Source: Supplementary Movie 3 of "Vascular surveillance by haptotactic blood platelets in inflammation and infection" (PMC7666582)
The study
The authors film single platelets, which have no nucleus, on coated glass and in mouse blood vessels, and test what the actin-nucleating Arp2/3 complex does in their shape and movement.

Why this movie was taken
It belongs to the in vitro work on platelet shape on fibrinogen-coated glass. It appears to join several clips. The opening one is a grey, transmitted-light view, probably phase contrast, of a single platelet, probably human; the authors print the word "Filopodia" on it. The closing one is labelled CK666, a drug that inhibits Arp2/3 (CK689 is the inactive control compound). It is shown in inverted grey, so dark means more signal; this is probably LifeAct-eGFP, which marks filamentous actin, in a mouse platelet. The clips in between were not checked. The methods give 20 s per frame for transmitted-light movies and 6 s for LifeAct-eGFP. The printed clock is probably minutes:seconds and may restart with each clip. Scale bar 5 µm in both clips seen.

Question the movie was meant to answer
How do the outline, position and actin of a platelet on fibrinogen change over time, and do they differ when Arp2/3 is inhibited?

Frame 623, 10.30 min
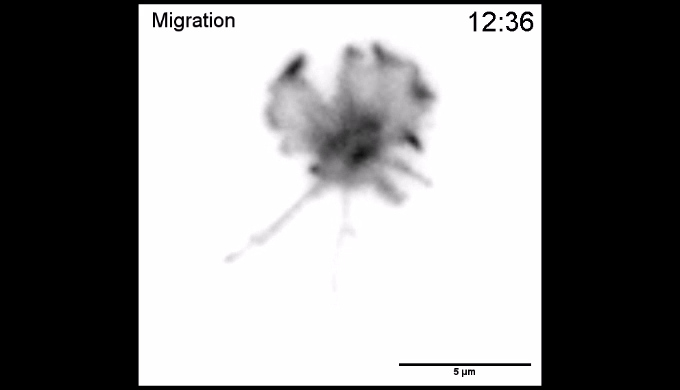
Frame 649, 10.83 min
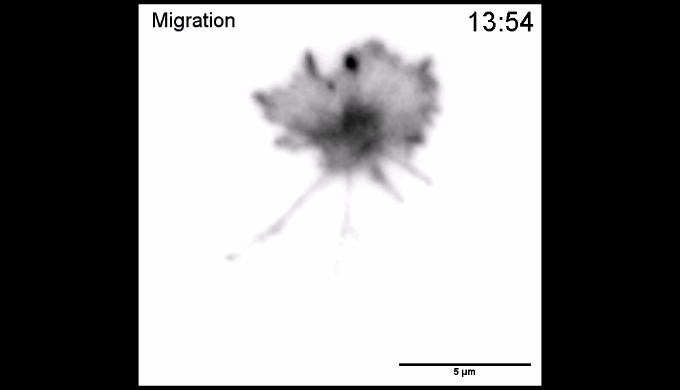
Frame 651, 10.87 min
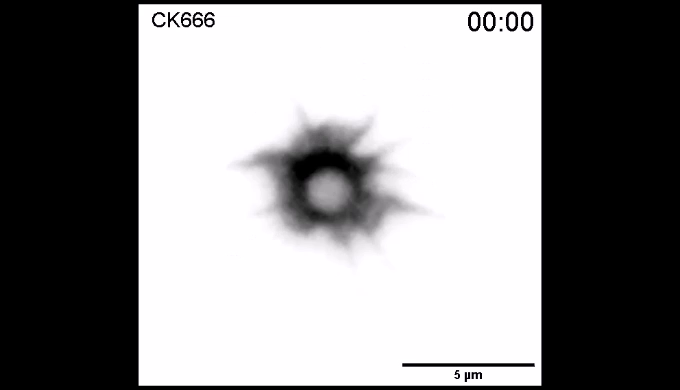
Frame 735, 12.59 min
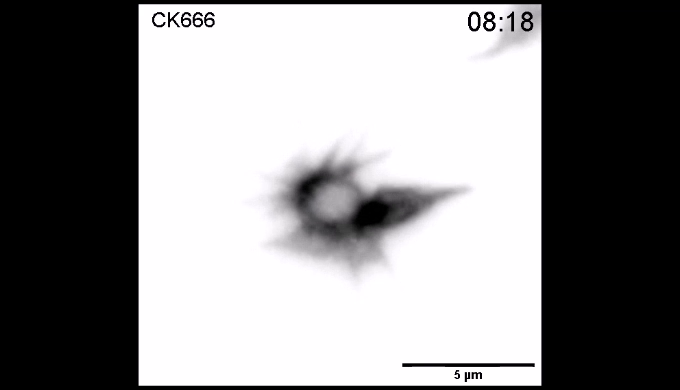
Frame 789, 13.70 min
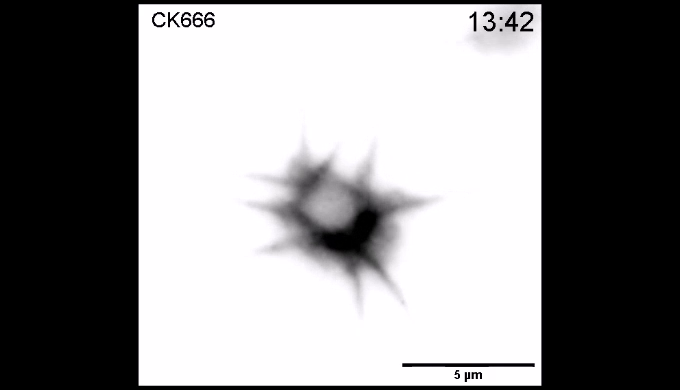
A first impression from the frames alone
Dense actin switches from one pole to nearly the opposite pole, passing through a two-patch state. Seen: the dense patch sits beside a long spike at 02:06, the ring is more even at 04:06, two dense regions on opposite sides coexist at 06:06, and by 07:54 the side opposite the first spike holds the main patch and the blade. At 00:00 long spikes already project in roughly opposite directions. Inference: under Arp2/3 inhibition the cell can still polarise, but two poles may compete for a limited pool of actin or myosin and neither is stabilised by a growing front. A patch travelling around the ring is an alternative, because only sampled frames were compared. The notes recorded the two patches but not a possible seesaw.

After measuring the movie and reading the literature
Platelet's dense actin changes sides once
In the one drug-treated platelet that could be measured, the densest actin faded on one side, evened out around the cell, and built up on nearly the opposite side, once and without swinging back.

This is one platelet and one event. The test for competing poles came out negative, and repeats, myosin and adhesion could not be tested.

A platelet treated with the Arp2/3 inhibitor CK666 cannot make a broad leading edge. Here it sits nearly still, with a pale centre, an actin ring and radiating spikes. The first reader saw the densest actin change sides and suspected a seesaw.

The change of sides is real. Dense actin lies at upper left, at the base of a long spike, for about 3.5 minutes. It fades, the ring becomes nearly even at about 4.4 minutes, two dense ends coexist from about 5.4 to 8.6 minutes, and the right-hand end wins and forms a blade. Early and late directions are 179 degrees apart; polarity falls from 0.18 to 0.03 and rises to 0.31. The left spike shortens from 2.7 to 1.5 um before the right one grows from 1.9 to 3.0 um.

It is not shown to be a seesaw. The sides correlate at -0.92, but that is one slow transition; detrended, about -0.3, no stronger than for other opposite sectors. The left falls first and then stays level while the right grows. There is no return.

The route is less certain. A synthetic rotating patch keeps its polarity; here polarity collapses, as in a crossfade. Yet a crossfade fits badly at 4.0-4.8 minutes, the bottom of the ring brightens before the right side, and close to the centre the weak mean direction turns through the bottom. Hand-over through an even ring is my best description, at about 50%, with partial travel along the lower flank the main rival.

There are cautions. Between frames 695 and 697 the outline area drops 15% and the ring darkens, after a softer frame: contraction, refocus or both. Fading began earlier and the blade took minutes. The display is clipped. Faint debris passes the lower-right spikes at frame 675.

The cause is untested. Loss of grip at the left spike, with actomyosin gathering beside a spike that held, is inference.

The paper reports side-to-side actin waves for the untreated platelet; for CK666 it reports blocked lamellipodia, arrest and faster retrograde flow. Fig. 3 shows fixed CK666 cells; Supplementary Fig. 3a was unavailable. The nearest earlier study filmed the same cell, label, drug and surface and, in the passages read, describes blocked spreading and nodules. What may be new is a single relocation of dense actin. No movie opened could repeat it. Interest is modest.

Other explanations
1. Travel around the ring, partial or along one flank (about 28%). FOR: bottom sector rises from 0.64 to 0.96 before the right rises; faint band from left through bottom to lower right in the dense-area map; innermost direction turns 158 to 242 deg; shifts of 20-35 deg at 180-240 s; late drift. AGAINST: polarity collapses, a second peak stays near 115-150 deg, best shift is zero up to 72 s. It may be part of the hand-over.
2. Two poles competing for a limited pool, a true seesaw (about 5%). FOR: raw correlation -0.92. AGAINST: one transition only; detrended value no stronger than for other opposite sectors; the left is level while the right grows; no return.
3. Focus, stage or display artefact (about 8%). FOR: soft frame 695, jump at 695-697, clipping. AGAINST: spikes change length, a blade forms, and the change lasts about 5 min.
4. External trigger such as debris or flow (about 9%). FOR: faint debris passes at frames 661, 675, 685 and 699, and at 675 it lies over or beside the lower-right spikes, about 2 min before the right side gains. AGAINST: it is brief and no lasting contact is seen; the neighbouring cell at upper right appears after the right side began to rise.

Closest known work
NEAREST: PMC4458878 (opened): Lifeact-GFP mouse platelets with CK666 on fibrinogen, filmed live; inhibition blocked spreading and actin nodules. Same cell, label, drug and surface. Left as possibly new: one relocation of the dense patch to the opposite side. Its movie was not viewed and may show the same.
PMC7281675 (opened): platelets form an actin ring, seemingly by myosin contraction; no CK666 or pole switch in passages read.
PMC3996625 (opened): reconstituted actin cortices break symmetry into a polar cap by myosin-driven flow over about 10-20 min; no platelet, no switch in passages read.
PMC4900667 (opened): protrusions compete through membrane tension, neutrophils and models; the competition idea with WAVE-dependent fronts.
PMC7380942 (opened): several competing protrusion centres after ROCK inhibition; different perturbation.
PMC7028084 (opened): Arp3 knock-down T cells round up and bleb; no pole switch in passages read.
Source: PMC7666582.

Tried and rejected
Raw anticorrelation as proof of a seesaw: rejected; one slow change gives it for opposite sectors in general. Steady rotation as the main account: disfavoured by polarity collapse and the synthetic tests, but not excluded as a part. Pure two-template crossfade: rejected for 4.0-4.8 min. Narrow annulus alone (14-36 px): low contrast, so wider annuli were added; its turn through the bottom is reported as contrary evidence. Hole-tracking error: a fixed centre gives the switch too. Untreated clip: the lag-shift test gives almost zero although diagonal tracks are plain in its kymograph, so that test misses waves running both ways. Printed-clock check failed because the crop cut the digits. Repeats in Movie 4: no actin label and cells too small.

